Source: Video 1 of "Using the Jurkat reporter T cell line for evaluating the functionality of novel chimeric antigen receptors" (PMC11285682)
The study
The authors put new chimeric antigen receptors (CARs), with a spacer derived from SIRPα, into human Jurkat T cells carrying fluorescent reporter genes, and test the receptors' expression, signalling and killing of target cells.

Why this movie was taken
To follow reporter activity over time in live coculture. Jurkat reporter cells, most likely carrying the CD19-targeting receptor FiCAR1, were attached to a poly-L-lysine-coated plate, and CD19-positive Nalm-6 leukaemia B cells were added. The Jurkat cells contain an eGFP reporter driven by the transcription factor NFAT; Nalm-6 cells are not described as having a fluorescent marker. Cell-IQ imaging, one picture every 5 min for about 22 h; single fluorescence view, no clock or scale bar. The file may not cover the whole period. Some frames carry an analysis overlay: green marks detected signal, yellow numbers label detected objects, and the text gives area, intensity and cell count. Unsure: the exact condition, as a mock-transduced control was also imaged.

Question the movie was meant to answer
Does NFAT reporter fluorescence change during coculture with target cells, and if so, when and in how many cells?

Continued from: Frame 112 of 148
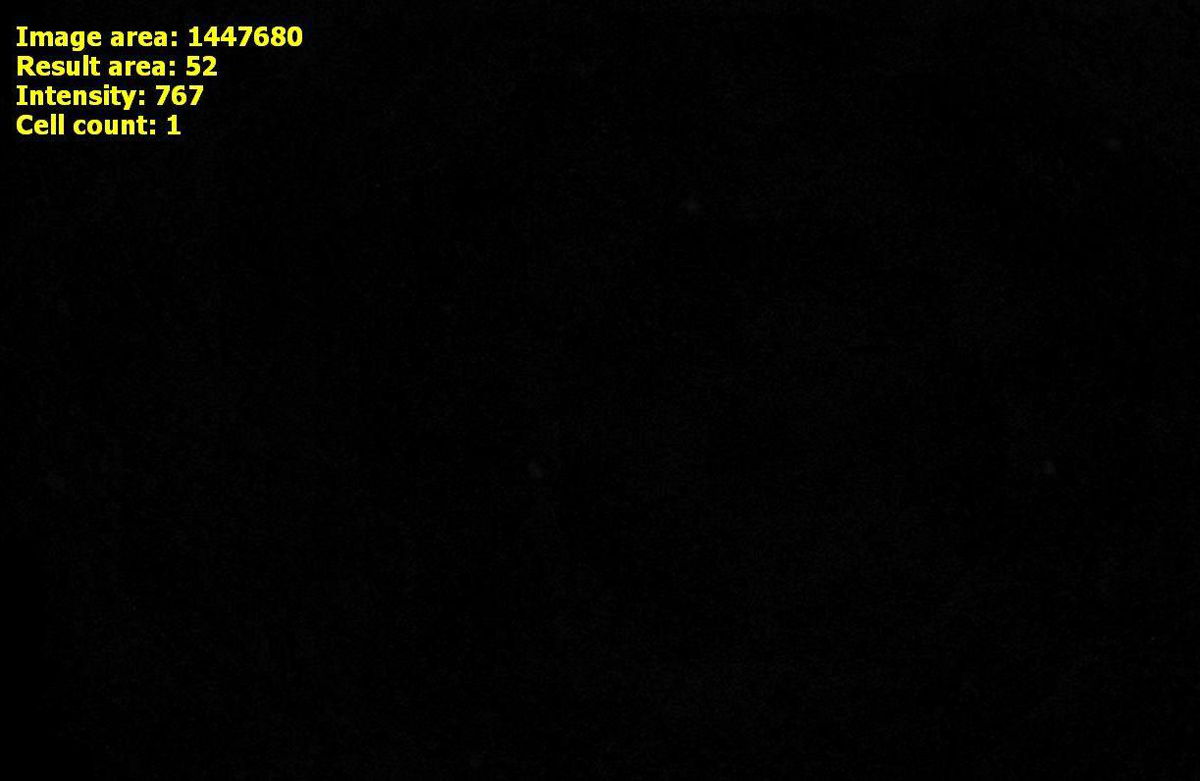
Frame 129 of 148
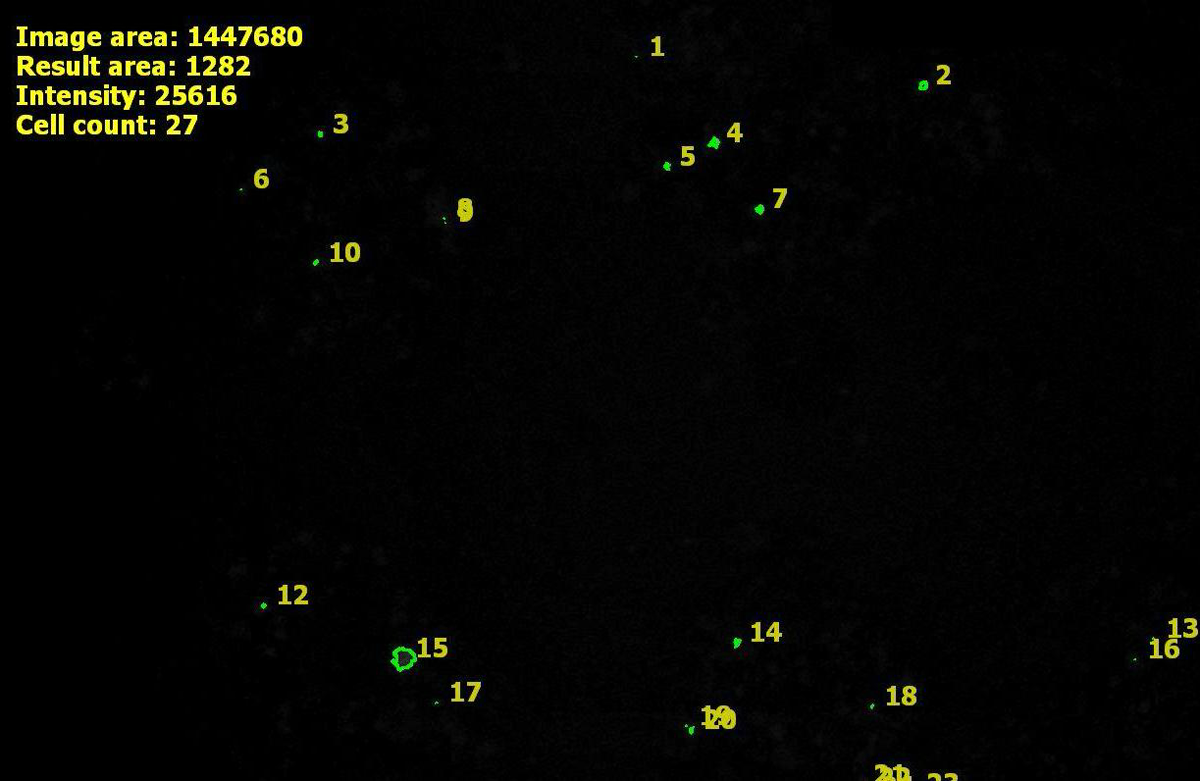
The coculture now shows the clearest build-up of NFAT reporter so far. Detections stay between one and six through frame 119, then jump to 32 by frame 124 and fluctuate between 18 and 29 to end at 27; detected area rises from 52 to 1,383 pixels by frame 124 and ends at 1,282. The labelled rise is thus a silent phase, a steep climb and a plateau. Beneath it, dim unlabelled cells multiply more evenly, roughly tenfold over the interval, in loose groups in the upper and lower field, so many more Jurkat cells probably sit just below threshold. This fits CAR–CD19 engagement driving calcineurin–NFAT signalling, with a lag while eGFP accumulates and cells cross threshold at different times.

One much brighter cell inflates the total. It appears at the lower margin around frame 117 and drifts inward, so its signal need not have been made here; it could be a strong responder or a dying autofluorescent cell. At frame 124 its outline is split into several labels, which helps make that count the highest.

Inward drift and clustering may add positives too, and neither target contact nor a mock comparison is visible. The spots do not coincide with those of the opening dark sequence, so this is another field that repeats its course: near silence, then scattered gain. That makes a general rise in this channel more credible, though not its cause.

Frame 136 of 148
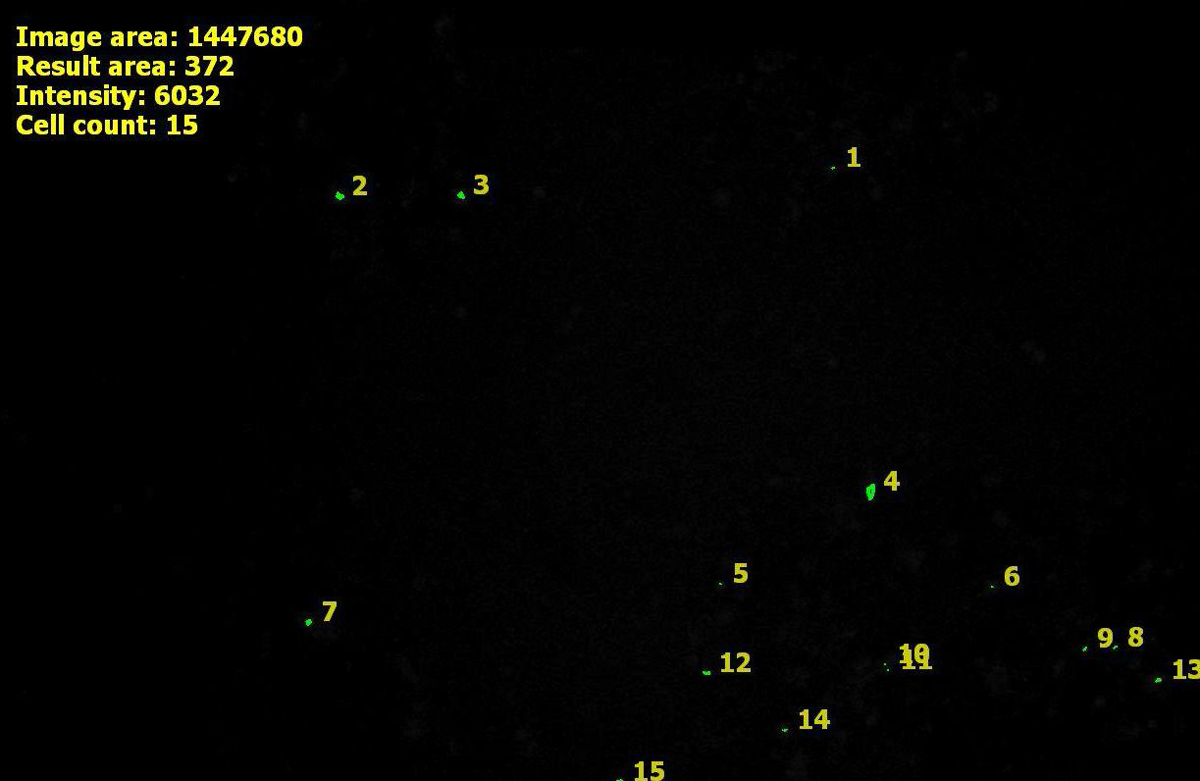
The detected NFAT reporter signal does not hold: detected area stays near 1,000–1,200 pixels at first, then falls to 372, and detections drop from 27 to 15. The dim population persists better. Brightened frames still show some 70 to 90 faint, unlabelled cell-like spots throughout, though fewer than at the previous peak. Calcineurin–NFAT shutdown would stop new eGFP synthesis but could not clear stable eGFP this quickly, so the labelled positives are probably drifting, lifting out of focus or slipping below threshold.

The single brightest cell, low on the left, drifts slowly upward and then disappears between frames 134 and 135, when the summed intensity halves. It probably detached, or died and leaked its eGFP; neither can be seen, and a killer cannot be named.

Signals also redistribute. The upper groups thin to three, while several cells become detectable toward the lower right, so new or arriving responders partly offset the losses. Few dim signals keep their positions, consistent with weakly held lymphocytes. My earlier "clearest build-up" therefore probably mixed eGFP accumulation with cell movement, and durable CD19-driven recruitment remains unproven.

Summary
In T cells generally, a CAR clustered by its antigen signals through calcium and calcineurin to NFAT. Here NFAT drives a stable eGFP that appears late and records accumulated activity. The file holds four series of 37 frames from what appear to be three fields. The first field is shown twice: in fluorescence (true order 34–37, then 1–33) and in transmitted light (73–74, then 38–72), with the same cells marked. In it, cells compact and fuse into aggregates while faint fluorescent spots rise from about two to about 25 by mid-series and then hold. A second field (75–111) begins as an even lawn, clumps, and goes from two detections to sixteen (frame 89), swings between about seven and twenty, and ends at five. A third, analysed fluorescence series (112–148) climbs from one detection to 32 (frame 124), stays near 20–30 until about frame 133, then declines to none at frame 145 and three at the end. If 37 frames span the stated 22 hours, one step is about 36 minutes; no clock confirms this.

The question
Yes, NFAT reporter fluorescence changes, but in few cells. In all three fields a nearly silent start is followed by a rise over roughly the first third to half of the series, as expected of delayed eGFP accumulation; under the 22-hour assumption, that is within about 7–11 hours. Numbers reach about 25 dim spots in the first field and about 20 and 30 detections in the others, among many hundreds of cells. In other NFAT-eGFP Jurkat cells stimulated by target cells, positives peaked at 24 h among samples taken at 8–48 h (PMC5915142). The late fall in the second and third fields is therefore unlikely to be real reporter loss. In the third field the visible background fades too and dim cells remain visible under brightening, so drift, focus, display and detection limits probably contribute. One very bright cell and split labels inflate some counts. With the mock condition unidentified and Nalm-6 cells unlabelled, the movie does not show that CD19 caused the change.

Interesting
Fluorescent cells concentrate in aggregates. In the first field about three quarters of spots lie in clumps covering less than a fifth of the area. This could be CAR–CD19 contact, but clumps are several cells thick, so cell number alone explains part of it. I am sure of the location, not the cause. Labelling Nalm-6 and counting positives per Jurkat cell inside and outside clumps would test it.

Aggregates form, fuse and round up in both transmitted-light fields, so clumping may be antigen-independent adhesion that brings partners together. I am confident of the fusion, less so of the mechanism. Blocking LFA-1 or ICAM-1, CD19-negative Nalm-6 and each line cultured alone would separate adhesion from recognition. Poly-L-lysine is another suspect, since it can partly immobilise T-cell receptors and may disturb the resting state (PMC8322097); CAR-negative Jurkat cells on the same coating would show how much reporter it induces.

The brightest cell of the third field vanishes between frames 134 and 135 as the summed intensity halves. It could be a strong responder that detached or ruptured, or an autofluorescent dying cell. I am sure of the loss only. A viability dye, a second emission channel and a constitutive Jurkat label with z-stacks would distinguish these.

